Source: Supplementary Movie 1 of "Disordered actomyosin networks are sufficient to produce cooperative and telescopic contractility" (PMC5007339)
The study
The authors build a cell-free, two-dimensional model of the cell cortex from purified proteins and use light to control where and when myosin is active, to study how F-actin organization relates to actomyosin forces.

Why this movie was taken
It is the basic example of local light activation. No cells are present. Phalloidin-stabilized F-actin labelled with Alexa 568 (shown in grey/white) is crowded onto a lipid bilayer by methylcellulose. Non-muscle myosin II is added but not shown here; it is held inhibited by 20 µM blebbistatin. No separate F-actin crosslinker is listed in this assay. A circular region is pulsed with 405 nm light, which inactivates blebbistatin, for 100 ms before each image. The circle is not drawn, and its size in this movie is not stated. Red arrows are the F-actin flow field from particle image velocimetry, scaled to the largest vector in the whole series. Single panel, spinning-disk microscope, images every 10 s; printed clock 00:00 to 09:00 (read as min:s). Scale bar 10 µm.

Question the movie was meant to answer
Does the F-actin network move or change after local 405 nm illumination, and if so where, in what direction and when?

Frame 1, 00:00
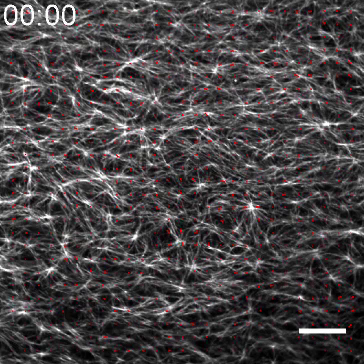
This is a cell cortex reduced to a few parts: a thin sheet of F-actin pressed onto a lipid bilayer by methylcellulose, with non-muscle myosin II added as the motor. Phalloidin stops the filaments from depolymerizing, so any later change in actin should come mainly from transport, bending, breakage or rebundling rather than turnover. Myosin II assembles into bipolar filaments whose heads can pull on several actin filaments at once. Blebbistatin holds those heads in a weakly bound, low-force state, and 405 nm light destroys the drug's activity, so motors should be freed only where the light falls. The experiment asks whether local motor activity moves a network with no added crosslinker, and in which direction.

At 00:00 the network is essentially at rest: the flow vectors are little more than dots with no shared direction. Actin spans the whole field as a dense, interwoven mesh of curved filaments and thin bundles, disordered locally but with a mild bias along one axis. Scattered bright foci have filaments radiating from them like small asters. They are probably places where filaments are gathered by myosin, through earlier or residual activity, or bundled by crowding; with myosin unseen, the frame cannot decide. No region yet stands out as activated.

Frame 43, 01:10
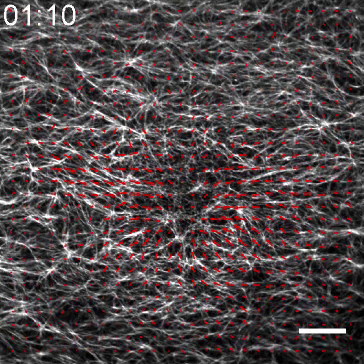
The network is now contracting toward one central region, as expected if light has freed myosin II there. Small inward vectors appear on all sides of the centre by about 10–20 s. The flow then grows fastest along the network's initial alignment axis: by 60–70 s actin 6–13 µm out moves at about 1.1–1.5 µm/min along it, against 0.3–0.6 across it. Aligned filaments probably transmit pull best, since three networks in a companion movie, aligned in different directions, also flow faster along their own axis at first. Foci on the flanks have moved inward by up to about 2 µm, while the far top and bottom barely move.

Speed is near zero at the centre, where opposing flows meet, rises to about 9–15 µm out and then fades. That is expected if active motors fill a region of roughly that size and drag the sheet around it. Filaments on the flanks straighten and point inward, suggesting tension beyond the motors. With no added crosslinker, myosin filaments bridging actin, helped by entanglement and crowding, probably provide the coupling.

The centre turns finer-textured without filling in, perhaps because filaments break or bundles are drawn apart. Its brightness hardly changes while the mesh around it brightens slightly, so no fading circle betrays 405 nm bleaching.

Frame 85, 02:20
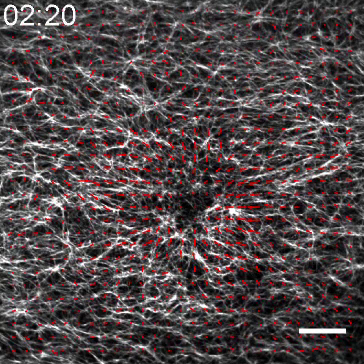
The contraction is now more nearly radial. At 01:10 actin moved mainly along the network's alignment axis; from about 01:20–01:30 clear inward vectors also come from above the centre, and those from below have strengthened, while many of the longest flank vectors have shortened. Within about 13 µm of the centre the speeds now match, at roughly 0.7–1 µm/min from every side, but farther out the flow along the axis is still faster. Alignment therefore seems to help pull travel far rather than to decide where the network can contract. Tension has probably spread through bridging myosin and entangled filaments to actin lying across that axis, though the far top and bottom still show little directed flow.

Around the lower centre, filaments converge radially, and a focus on one flank becomes brighter and more compact as it creeps inward by roughly 1–2 µm. Motors are probably gathering and bundling actin there.

The very centre now loses actin signal: the innermost 2–3 µm fades by about half, while the mesh just around it keeps its brightness or gains. Bleaching by the repeated 405 nm pulses should dim the whole illuminated circle, and the converging region is several times wider than this patch. Filaments being drawn toward the surrounding foci, or broken by myosin as seen on other membrane-bound actin at low ATP (PMC3545444), therefore fit better.

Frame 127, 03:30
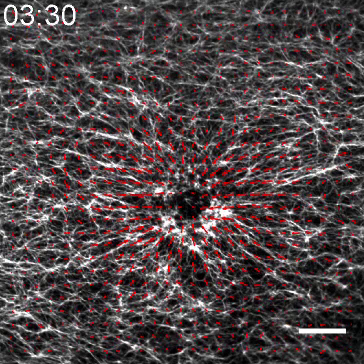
The contraction now compacts actin as well as moving it. By about 03:00 inward vectors surround the centre in nearly every direction, and flank vectors that had shortened by 02:20 are long again. Actin 9–15 µm out moves at a little over 1 µm/min, several times faster than at the inner edge, so it piles up. Separate foci below and beside the centre thicken into a bright, incomplete rim; the upper side stays finer and speckled. This brightening cannot come from bleaching and shows local accumulation, probably by myosin pulling filaments together. Outside the rim, bundles straighten into an aster-like array, consistent with tension along them, while the far top and bottom hardly move.

The dark centre deepens more than it shrinks, and is now a patch about 6 by 8 µm. Without visible outward recoil, a sudden tear is unlikely. Bleached actin squeezed inward is also unlikely, because no wider circle dimmed before actin converged, and in a companion movie actin arriving in marked 405 nm circles grows brighter. Probably actin from the middle is gathered into the rim clumps on all sides, with filament breakage adding to the loss. Vectors inside such dim actin are unreliable.

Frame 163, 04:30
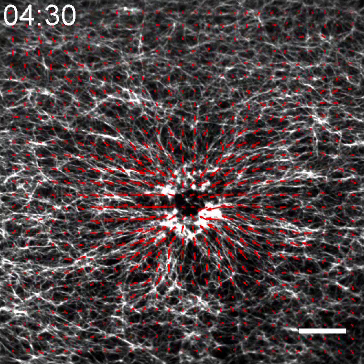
The contraction is speeding up, and the compacting actin is consolidating into fewer, thicker clumps around the centre. Inward speed 6–13 µm out rises from about 1 to 1.4 µm/min. Separate foci below and beside the centre fuse into thick clumps that move inward by roughly 1–1.5 µm in this minute, and the sparser upper side now gathers bright foci too. The most likely cause is freed myosin II drawing neighbouring filaments together until clumps share enough bridges to move as one body. The dark centre narrows to about 6 µm as the clumps close in, which argues against a tear being pulled open by tension at this stage.

Actin now comes in at similar speed from every side near the core, and inward vectors reach some 15–20 µm above and below it, although flank vectors remain among the longest. Below the rim, mesh is drawn into radial strands with darker gaps between them. Phalloidin limits turnover, so these gaps probably reflect actin exported toward the rim and bundled rather than depolymerized. The far top and bottom show little net flow and still cover the membrane, so the directed pull fades before reaching them, but their shared alignment has loosened.

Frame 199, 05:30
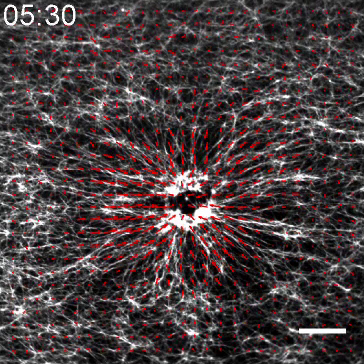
The contraction runs at its fastest in this minute, about 1.3–1.4 µm/min near the core, and the gathered actin is packing into a denser, more cohesive core. On the upper side, separate foci merge into a lumpy cap; below, clumps fuse into a thick crescent whose outer edge draws inward by about 2 µm. Freed myosin II bridging many filaments probably makes each body behave as one contractile unit.

The core is not becoming a closed ring. Two opposing arcs close on each other, the gap between them falling from about 9 to 6 µm, while darker openings remain on the flanks. The dark space is left flatter but wider along the original alignment axis. The openings are probably mesh stretched thin or emptied as the clumps pull together; vectors crossing them cannot be trusted.

Farther out, actin above and below is drawn into straighter radial strands separated by cleared space. This supports tension transmitted beyond the core, with filaments exported inward and not replaced. The distant mesh stays in place but keeps losing its alignment, so filaments there rearrange without net flow.

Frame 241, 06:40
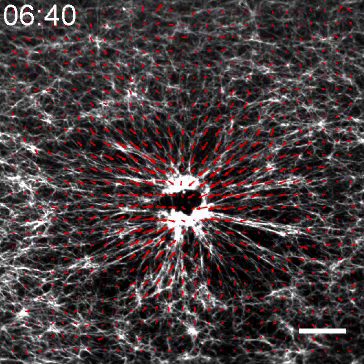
The network keeps feeding actin inward, but the core is now compacting without closing its centre. The upper cap draws into a dense mass, so bright that its inner texture can no longer be read, and the lower crescent thickens with two stout roots extending into the radial strands below. Freed myosin II is probably pulling these bundles in and zipping them together. A thin wall of actin now links cap and crescent on one flank, while the opposite flank stays open and the dark space shifts toward it by about 1–2 µm.

The arcs stop approaching at about 5 µm, while the dark space lengthens along the original alignment axis and loses its remaining specks. Such clearing is best explained by actin being drawn into the arcs and wall, and tension may now help to hold the space open.

Flow peaks until about 05:30 and then halves, to about 0.7 µm/min near the core by 06:40. The loss is greatest above the cap and on the flank where the wall forms; the open flank still flows at about 1.4 µm/min. The dense core and its wall may be resisting further compaction, or the thinned strands may have less actin left to deliver.

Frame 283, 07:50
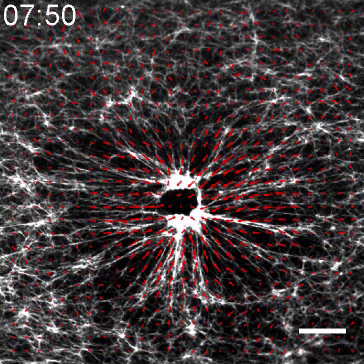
The network keeps contracting around its core, but ever more slowly, and the core itself is no longer closing. Speed near the core drops further, to about 0.45 µm/min, a third of its peak. Vectors below lengthen briefly around 07:40–07:50, out to about 20 µm, but this does not reverse the decline. The ring of mesh 12–22 µm out has lost more signal than the distant sheet, so the contraction is probably using up the actin around it; with phalloidin limiting turnover, nothing replaces it. The roots below the crescent shorten as they are drawn into it, probably by freed myosin II sliding and bundling their filaments together. Farther out, the remaining mesh is combed into sparser, straighter strands with wider gaps.

Cap and crescent draw slightly apart, by about half a micrometre, and the dark space becomes rounder and smooth-edged. The wall joining them straightens and thins, as a tensed cable would. Probably the radial strands now pull outward on the compacted actin about as strongly as its own motors pull inward. This fits an actin-poor hole held open by tension better than bleached actin, and vectors crossing the hole are not reliable.

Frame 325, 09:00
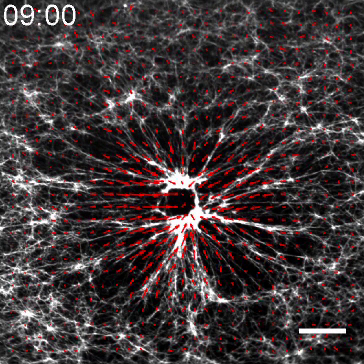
The network is still contracting at the end of the movie, nine minutes in, and actin now begins to enclose the open side of the core. On that flank, fine filaments draw inward and form a thin, bowed fence between cap and crescent. The hole narrows along the original alignment axis by about 1–2 µm, but the cap-to-crescent gap stays near 6 µm, so inward and outward pulls seem balanced only across the gap. The opposite wall stays thin and taut, while the crescent's mass shifts toward its attachment.

Below the core, roots and strands gather into fewer, thicker bundles, probably zipped together by freed myosin II. Flow near the core recovers part of the way from about 08:20, mainly on the flanks, to roughly 0.7 µm/min overall, still only about half its peak. Strained attachments may be slipping, although the longest vectors cross faint actin and may be exaggerated. The mesh between core and distant sheet has by now lost over a third of its starting signal, against about a tenth farther away, as expected if actin is exported faster than it is replaced.

Nearby foci still creep inward, while distant ones stay put. Even without an added crosslinker, local activation has thus produced sustained inward contraction with limited reach.

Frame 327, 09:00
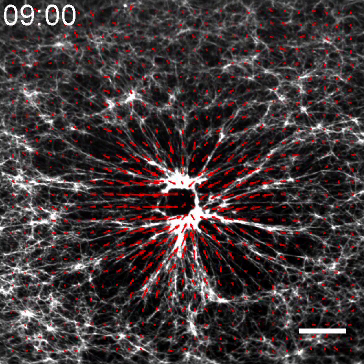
The actin network shows no new behaviour here: the clock still reads 09:00, and every focus, strand and flow vector is unchanged, so this is the same recorded moment held on screen. The stillness says nothing about whether contraction stopped. The last vectors still point inward, so the network was contracting when recording ended, and whether the hole would close or the strands would break is left open.

The final state answers the question of direction: actin moved inward from all sides, beginning within the first tens of seconds, and gathered into a dense core fed by straightened radial bundles. The distant mesh stayed in place but lost most of the shared alignment it began with. Freed myosin II is the likely driver. Because neither the motor nor the illuminated circle is shown, the edge of the active region can only be inferred: the converging actin spans about 10–12 µm around the centre throughout, and flow outside it fades over the next 10–15 µm.

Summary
Purified myosin II can contract a crowded F-actin sheet without an added crosslinker, probably because its bipolar filaments bridge actin filaments while entanglement and crowding spread the pull. Phalloidin limits turnover, so the changes mainly reflect transport, bundling and perhaps breakage. At 00:00 the mesh was nearly still, locally disordered and aligned along one axis. Inward flow began on all sides by about 10–20 s, became strongest along that axis by 01:00–01:10, and evened out near the centre from about 01:20–01:30. By 03:00–03:30 arriving actin was piling up in a bright, incomplete rim, fed by straightening radial strands. Flow peaked at about 1.4 µm/min between 04:20 and 05:30, as the rim condensed into two opposing arcs around a dark centre. It then fell to about a third of that by 07:50, while the arcs stopped closing, the centre became a smooth-edged hole and the surrounding mesh thinned. Flow recovered partly and was still inward at 09:00, when fine filaments fenced the hole's open side.

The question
The movie answers clearly that the network moves and reorganizes: actin flows inward from all sides toward one central region. Flow is near zero at 00:00, coordinated within 10–20 s, largely radial near the centre by 02:20, and still inward but slower at 09:00. The frames at 05:30, 07:50 and 09:00 show accumulation and radial bundling, with directed flow reaching roughly 25 µm from the centre and little net flow in distant mesh. The location is answered only partly. Neither the illuminated circle nor myosin is shown, but the converging region stays about 10–12 µm in radius and speed peaks 9–15 µm out. In the companion movie with marked circles, speed also tends to peak toward or just inside the boundary, so the active zone here is probably of about this size. Without a no-myosin or no-light control, myosin as the cause is inferred.

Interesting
First, a persistent hole forms at the convergence point (06:40–09:00). Its dark centre began as a 2–3 µm patch that faded while the wider converging region did not, and actin arriving in the companion movie's illuminated circles brightened, so bleaching is an unlikely main cause. Actin drawn into clumps, breakage, and tension from the strands remain. A hole is not inevitable: the companion's medium circle ends in a solid clump, its large one in a clumped ring with gaps. Confidence is moderate for an actin-poor hole, low for what holds it open. Cutting radial strands with a laser should close it if they do.

Second, early flow is about two to three times faster along the initial alignment axis. All three companion networks, aligned along different axes, show the same early bias, which favours better force transmission by aligned filaments over uneven illumination. Confidence is moderate; activating sheets with prepared isotropic or aligned actin would test it.

Third, distant mesh flows little yet loses most of its alignment by 09:00, and compact foci stand out. A smaller loss over three and a half minutes also occurs away from the marked circles in the companion movie. Residual myosin activity, stray light, long-range strain or slow relaxation could do this. Confidence is moderate for the change, low for the cause; imaging myosin and including unilluminated and myosin-free controls would separate these.

